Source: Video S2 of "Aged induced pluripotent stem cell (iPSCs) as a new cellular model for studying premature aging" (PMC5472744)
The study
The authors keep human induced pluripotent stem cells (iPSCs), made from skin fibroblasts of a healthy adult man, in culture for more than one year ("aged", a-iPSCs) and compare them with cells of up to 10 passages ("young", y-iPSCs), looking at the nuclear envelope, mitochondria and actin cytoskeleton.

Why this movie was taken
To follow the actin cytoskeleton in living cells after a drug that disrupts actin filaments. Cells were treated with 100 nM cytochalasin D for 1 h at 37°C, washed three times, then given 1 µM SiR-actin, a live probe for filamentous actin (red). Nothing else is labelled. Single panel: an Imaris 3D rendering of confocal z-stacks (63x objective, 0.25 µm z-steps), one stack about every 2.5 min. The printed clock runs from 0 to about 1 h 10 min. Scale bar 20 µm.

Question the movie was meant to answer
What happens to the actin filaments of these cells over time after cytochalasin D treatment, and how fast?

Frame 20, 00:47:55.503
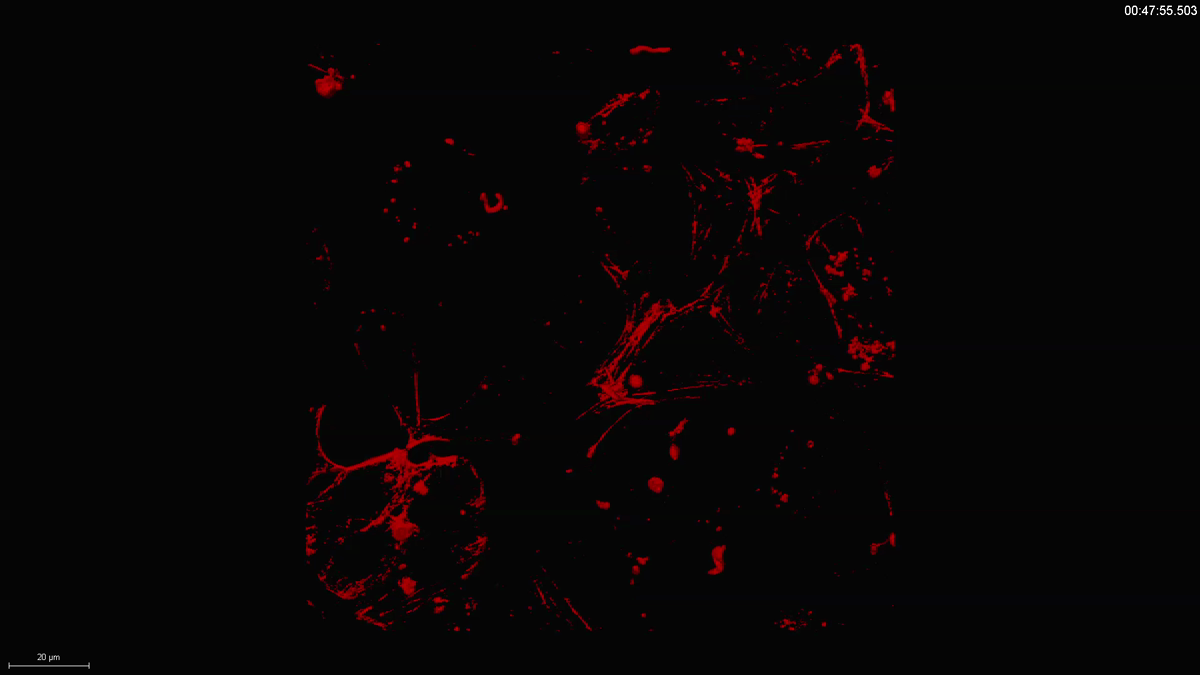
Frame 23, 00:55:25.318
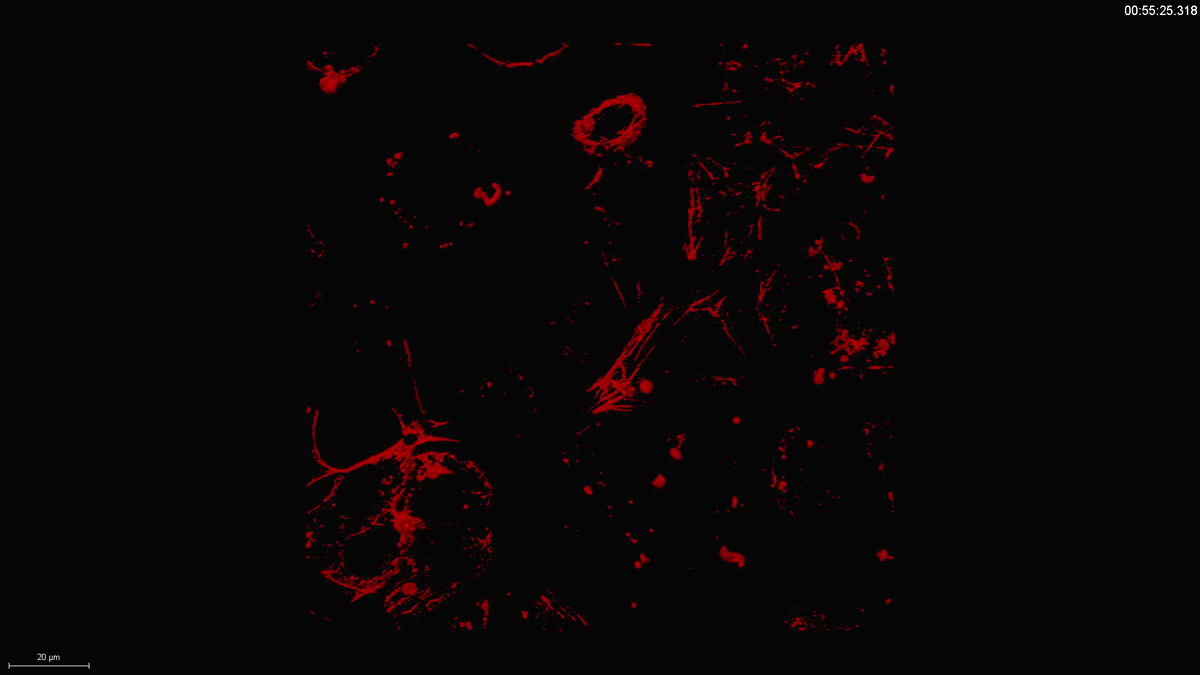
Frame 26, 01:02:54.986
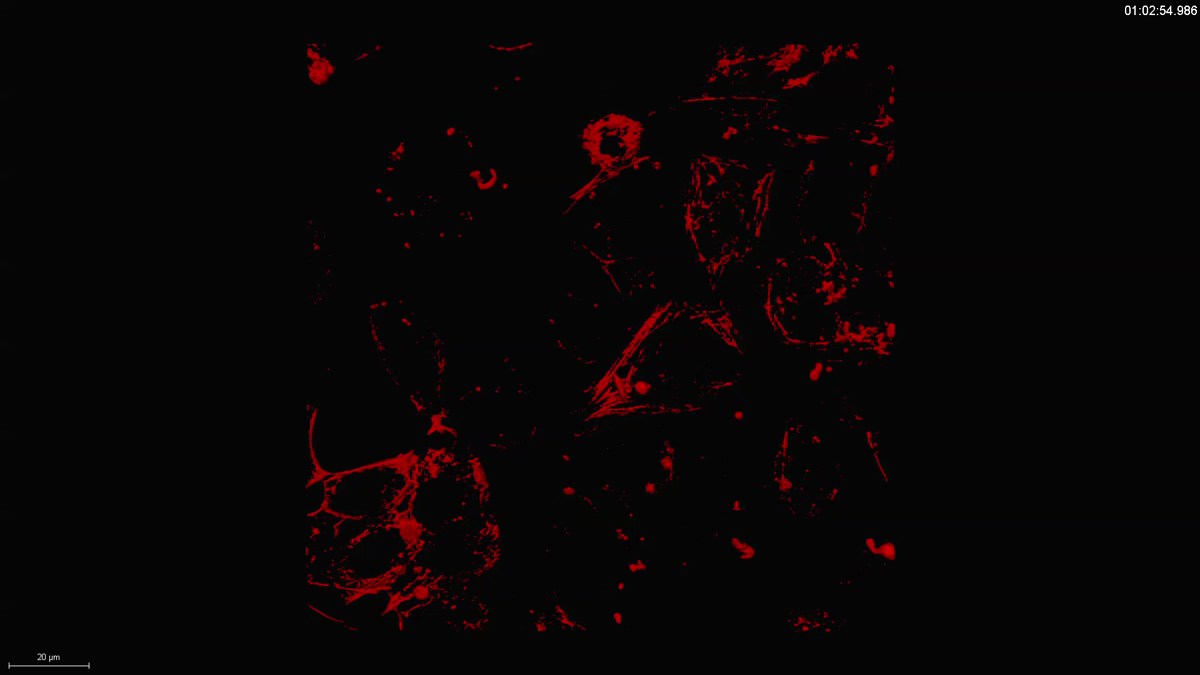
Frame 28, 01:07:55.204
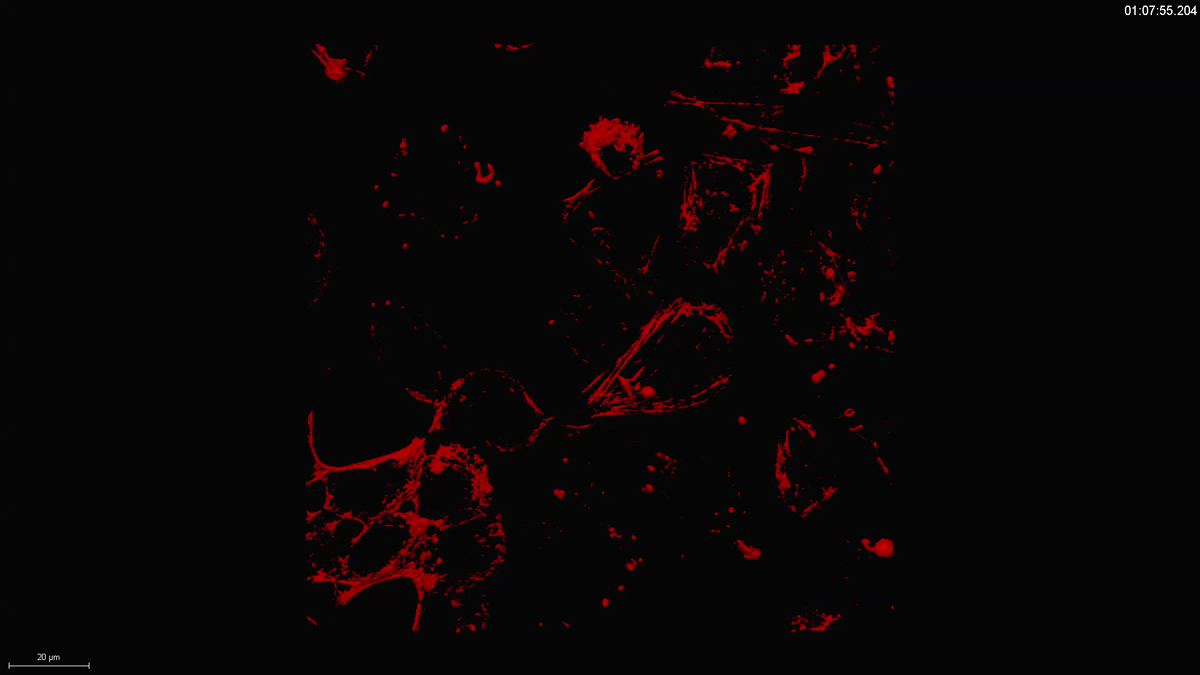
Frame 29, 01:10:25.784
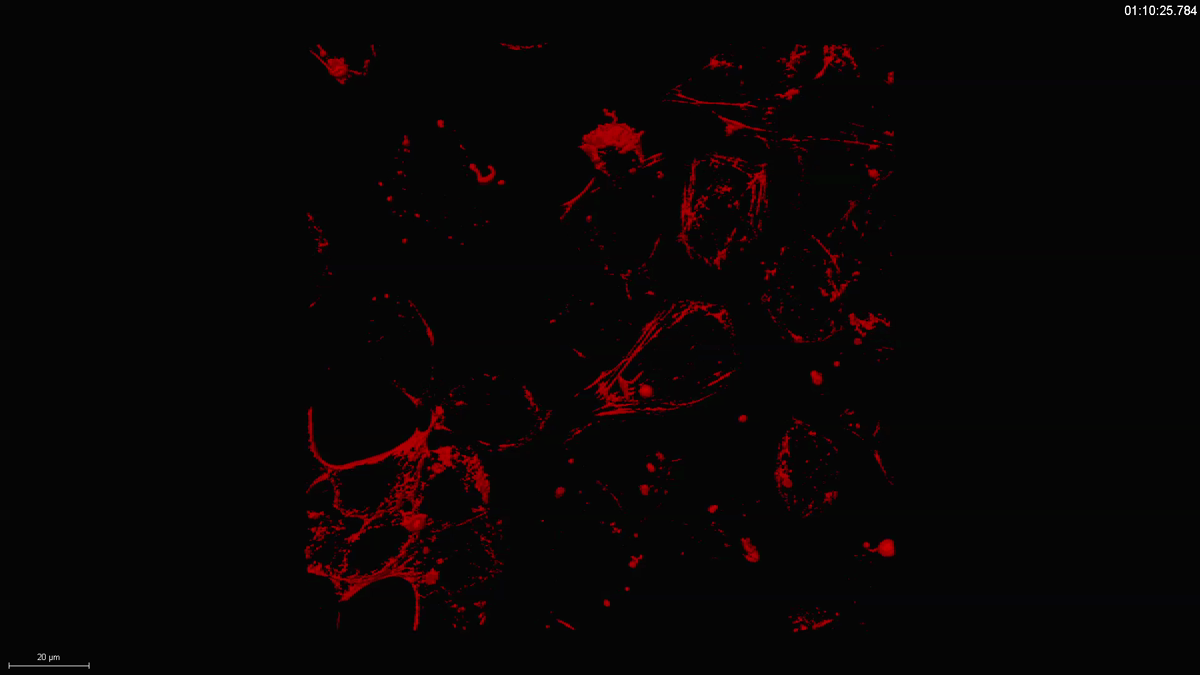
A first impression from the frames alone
One cell-sized actin ring assembles, rounds, narrows and becomes a spiky crescent. Seen: a broken oval at 45-50 min closes by 55 min, rounds, narrows its opening, grows a rough, outward-spiky wall, then opens on one side and condenses into a dense cap by 70 min. No other structure in the field does this. Inference: it could be a cortex contracting in a rounding, extruding or dying cell, a perinuclear actin rim, or an adhesive actin rosette. Known: calcium-triggered perinuclear actin rims in other cells are usually brief, lasting minutes, so a structure lasting over 15 min would be unusual for that reading.

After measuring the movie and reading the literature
One stem cell rounds up inside actin
As actin recovers after a filament-disrupting drug, one cell in one movie gains a bright actin rim, shrinks from an oval to a spiky ball in about five minutes and then piles its actin on one side; this looks like ordinary cell rounding, but whether before division or death was not tested.

What could not be tested comes first: there is no DNA, membrane, death or myosin marker, no side view and no inhibitor, so cause and mechanism are open. The count is one event, in one cell, in one of two movies.

The structure itself is real. One cell in the upper centre of the aged-cell movie gains a bright actin rim and changes shape much as the first reader described. Figure 4B shows the same ring and cap, so they are not products of the surface rendering.

The sequence has three parts. First, from about 38 to 53 min, a dotted outline of roughly 22 x 13-15 um fills in at almost constant size: rendered actin rises from 15 to 94 um2 while the hull stays near 195-245 um2. This is a border becoming visible, through actin recovery, probe loading or both. Second, within two frames (5 min) of closure the outline pulls in to 163 um2, becomes rounder, and its opening falls from 89 to 31 um2. Drift is 1 px or less per frame and two neighbouring regions do not collapse. Third, actin accumulates on the upper side: its share rises from 0.42 to 0.71, then 0.61. Against a steadily closing ring, the opening stops narrowing and shifts off-centre, and the hull rises again to 209 um2, probably because fibres enter it. "Condenses into a cap" is fair; "opens" overstates it. The round focus is on the rim, not in the middle.

The best reading is one cell rounding up. Figure 4B shows no cell edge outside the ring, which speaks against a rim around the nucleus. The paper's DNA-stained cells give the most useful comparison: among aged cells, a spiky round actin shell of about the same width with little DNA signal; among young cells, a thick actin rim around compact, lobed chromatin. They resemble a dying and a mitotic cell, an inference from two small published images. Rapid rounding with an actin cortex and retraction fibres is standard for mitosis; dying cells also round. I cannot choose between them.

The young-cell movie shows no such event, but one event says nothing about ageing. The paper's text does not mention the structure although its figure displays it. I found no report of this sequence after cytochalasin washout, a weak search, and each part is ordinary. Contraction caused by drug recovery itself remains possible.

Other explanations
Perinuclear actin rim, about 8%. For: the final size (about 15 um) is close to the long axis of Figure 4A nuclei (about 15 x 12.5 um, eye estimate). Against: the outline starts larger than a nucleus, pulls in, bears outward spikes and has no visible cell edge outside it. Duration is not decisive: PMC12868199 says rims last 1-5 min in some cells but are stable in B16-F10 cells. No nuclear label, so untested.
Extrusion by a neighbour-made purse-string, about 8%. For: the ring closes down, and a fibre bundle appears below it from frame 25. Against: the outer edge moves in as a single free spiky border, and the opening stops narrowing and shifts off-centre. A side view is needed.
Adhesive actin rosette, about 4%. Against: a cell-sized border collapsing as a whole.
Tilt, drift or display artefact, about 5%. Against: drift of 1 px or less per frame, no comparable collapse next to it, Figure 4B agrees. Part of the one-sided cap could still be a tilted or rolling cell, which a top view cannot exclude.

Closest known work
Nearest opened: PMC7423972 (passages), review of mitotic rounding. Same: an adherent cell becomes a round body with an actomyosin cortex and retraction fibres. Differs: no cytochalasin recovery and no one-sided cap in the passages read. What is left as new is only the order (rim closes, border collapses, cap forms) in one cell after drug washout.
PMC6395754 (opened, passages): mitotic cortical F-actin and tension; differs in question and cells.
PMC4191959 (opened, passages): ring-like F-actin around the metaphase spindle of HeLa cells; same: ring in a mitotic cell; differs: internal, relatively isotropic, not a shrinking cell border.
PMC12868199 (opened, passages): perinuclear actin rims; differs as in rivals.
PMC7810754 (abstract only): actin purse-string and lamellipodia in apoptotic extrusion.
PMC5140269 (abstract only): calcium-mediated actin reset, reversed within minutes.
No paper on ring-to-cap rounding after cytochalasin D washout was found; two keyword searches, so absence is weak evidence.

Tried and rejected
First size series cut the lower wall off at y=158-160 and underestimated frames 25-29; replaced by a check. Its upper/lower split used hand-set centres and did not show the asymmetry (0.41 upper at frame 29); rejected because of the truncation. The opening areas of a check come from a crop ending at y=160, which may clip the lower outer wall from frame 24 but not the opening; from frame 27 the same measure gives 0 because the wall is not closed. Box hulls for neighbours hold more than one structure; the third box (lower right oval) grows from 148 to 276 um2 as its outline fills in, so a changing hull alone can reflect the threshold. Frame-to-frame pixel turnover (64-86% of rendered pixels lost per three frames here, 9-43% in the young movie) shows that thresholded outlines flicker, so single-frame gaps in the rim are not treated as real breaks. The two round bodies at the edge of the young movie fill in as compact or clipped bodies and do not turn into a shrinking ring.

